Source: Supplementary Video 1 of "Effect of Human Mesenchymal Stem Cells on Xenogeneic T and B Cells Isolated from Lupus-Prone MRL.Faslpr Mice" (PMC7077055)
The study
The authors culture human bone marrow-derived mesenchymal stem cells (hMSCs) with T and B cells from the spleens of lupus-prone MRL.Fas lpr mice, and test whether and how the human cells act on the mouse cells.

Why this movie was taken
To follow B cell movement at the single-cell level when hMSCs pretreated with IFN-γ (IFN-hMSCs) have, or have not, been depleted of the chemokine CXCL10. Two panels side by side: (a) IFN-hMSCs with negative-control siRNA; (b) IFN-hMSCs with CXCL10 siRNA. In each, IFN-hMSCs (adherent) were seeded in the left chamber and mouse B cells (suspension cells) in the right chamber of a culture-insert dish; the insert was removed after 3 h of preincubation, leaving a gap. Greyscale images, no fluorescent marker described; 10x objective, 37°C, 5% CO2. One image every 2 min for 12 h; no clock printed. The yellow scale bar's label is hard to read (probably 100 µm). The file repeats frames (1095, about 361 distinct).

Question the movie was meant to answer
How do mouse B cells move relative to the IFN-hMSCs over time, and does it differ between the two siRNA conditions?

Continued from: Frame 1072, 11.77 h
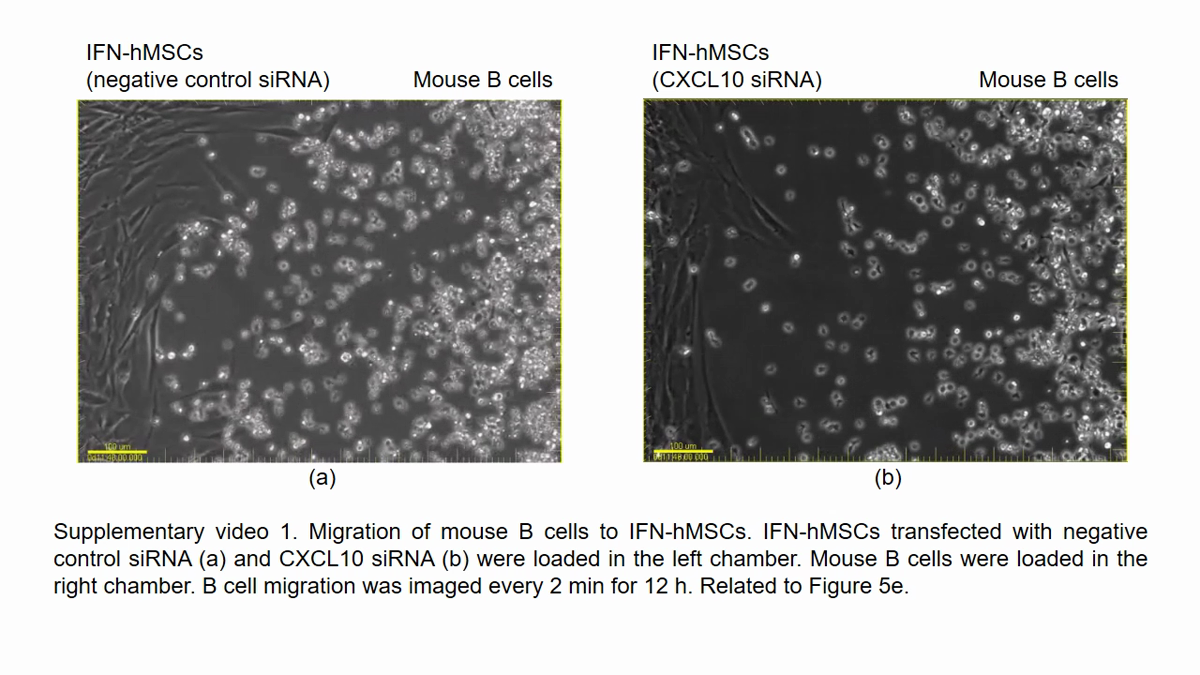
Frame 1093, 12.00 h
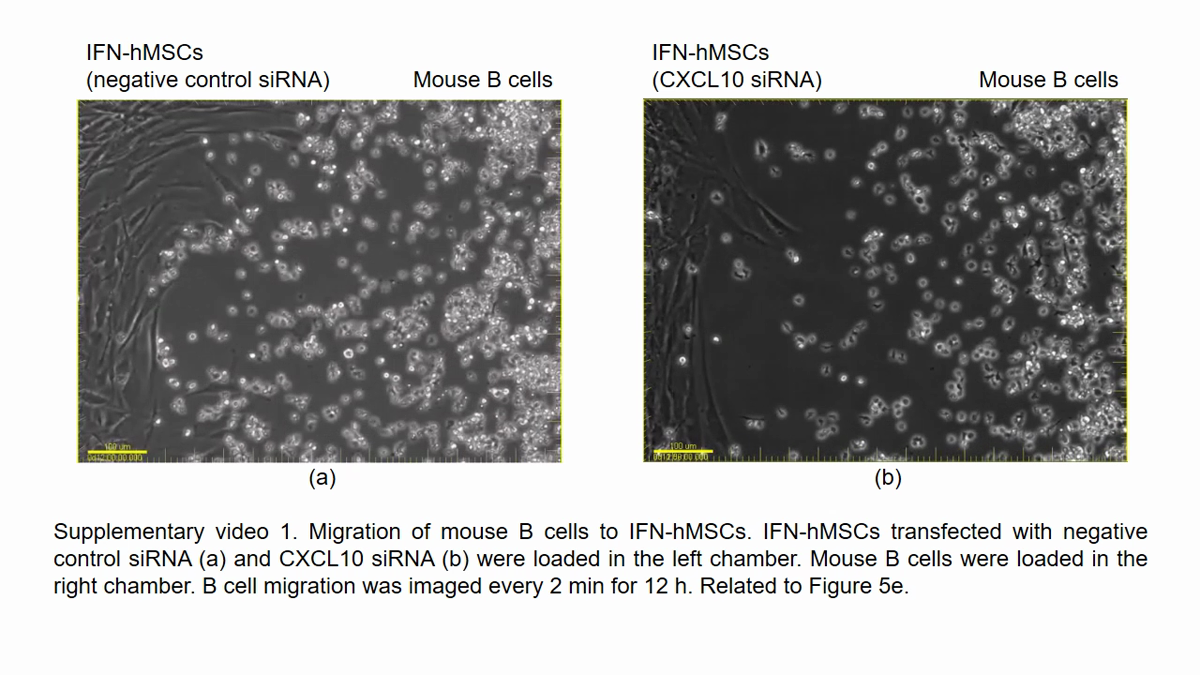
B cells in the control culture end the 12 h holding both to the stroma and to one another. The bunch at the upper process opens into a curved row along the neighbouring MSC border, as expected if adherent cells can still crawl, while the bay in front of it empties almost completely. Farther back, strands condense over about 10 min into a rounded aggregate, probably through B cell-to-B cell adhesion. A bright rounded cell in the lower gap hardly moves as neighbours rearrange, arguing against bulk flow.

Opposite CXCL10-depleted MSCs, one bright cell stays at the mid-field process tip throughout, so even this retention does not require normal CXCL10 supply. Others regroup near the upper border, and a few lie near the lower stroma, but the main front makes no clear advance. About half as many B cells occupy the inner gap as in control.

Overall, the movie fits CXCL10 promoting recruitment: over most of the record, isolated control cells drift toward the MSCs while those facing depleted MSCs hardly do. It does not prove it. The control's packed side also filled faster, its MSC processes grew out earlier, and there is only one field per condition.

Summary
IFN-γ-pretreated human MSCs probably secrete CXCL10, and mouse B cells bearing CXCR3 could crawl up its gradient; the movie shows neither molecule. At 0 h the populations face each other across roughly 550 µm. Control B cells leave their clumps within the first hour, the foremost at 3-4 µm/min. One touches an MSC at about 3.5 h and leaves again; lasting contacts begin near 4.6 h. The gap fills as a population from about 7.5 h, and cells collect along the stromal border and MSC processes by 8.5-9.4 h. After about 10 h clusters form and break up and moving cells lose most of their heading, though the inner gap keeps filling.

B cells facing CXCL10-depleted MSCs also crawl, some as fast, but early movers wander parallel to the border or away from it. One reaches the stroma at about 3.8 h and stays for about 3 h. Their front spreads later, and few lie beside the stroma at 12 h. In both cultures the packed side thickens, so B cells enter from outside the field. MSCs extend processes in both, earlier in the control, and one depleted MSC divides at about 9 h.

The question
The movie answers partly. More B cells reach the inner gap with control MSCs, and sooner: about 24 against 7 lie 120-360 µm from the stroma at 6.1 h, 63 against 17 at 8.9 h, and 96 against 47 at 12 h. From 3 to 8 h, isolated moving cells drift toward control MSCs at about 1 µm/min, but hardly toward depleted ones; after 10 h both drifts are small. The siRNA cells also move less on average (about 1.5-2 against 3 µm/min between 3 and 10 h), so CXCL10 may affect motility as well as direction. This fits CXCL10 promoting recruitment.

It does not prove chemotaxis. Starting density differed only modestly, but the control's packed side filled faster: it covered about 0.55 of its area by 5 h, a level the siRNA side reached near 10 h. At that matched coverage the siRNA gap was no emptier, so supply and crowding could explain much of the difference. Control MSC processes also shorten the crossing, and there is one field per condition, with no measured CXCL10.

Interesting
1. B cells linger on MSCs and their process tips in both cultures (control from about 4.6 h; siRNA from about 3.9 h, with one cell staying about 3 h). MSCs may capture cells through ICAM-1, which IFN-γ raises on them [PMC7723491], and LFA-1, without needing normal CXCL10 supply. Confidence: high for retention, low for mechanism. Test: blocking antibodies suited to each species, measuring dwell times.

2. B cells form and release clusters within minutes in both cultures. In the siRNA culture at 9.5-9.9 h, a group runs about 100 µm toward the stroma and then back. Reversible B cell-to-B cell adhesion could compete with guidance or let cells exchange signals. Confidence: high for reversibility, low for function. Test: seed at matched and lower densities, block LFA-1, and track cells labelled in several colours.

3. Control MSCs grow into the gap from about 2 h; the depleted ones begin near 2.7 h at the field edge but reach clearly into the gap only after about 5 h. CXCL10 might affect MSC spreading, or seeding and transfection may have differed. Confidence: moderate for timing, low for cause. Test: repeat without B cells using several siRNAs, then add back CXCL10.

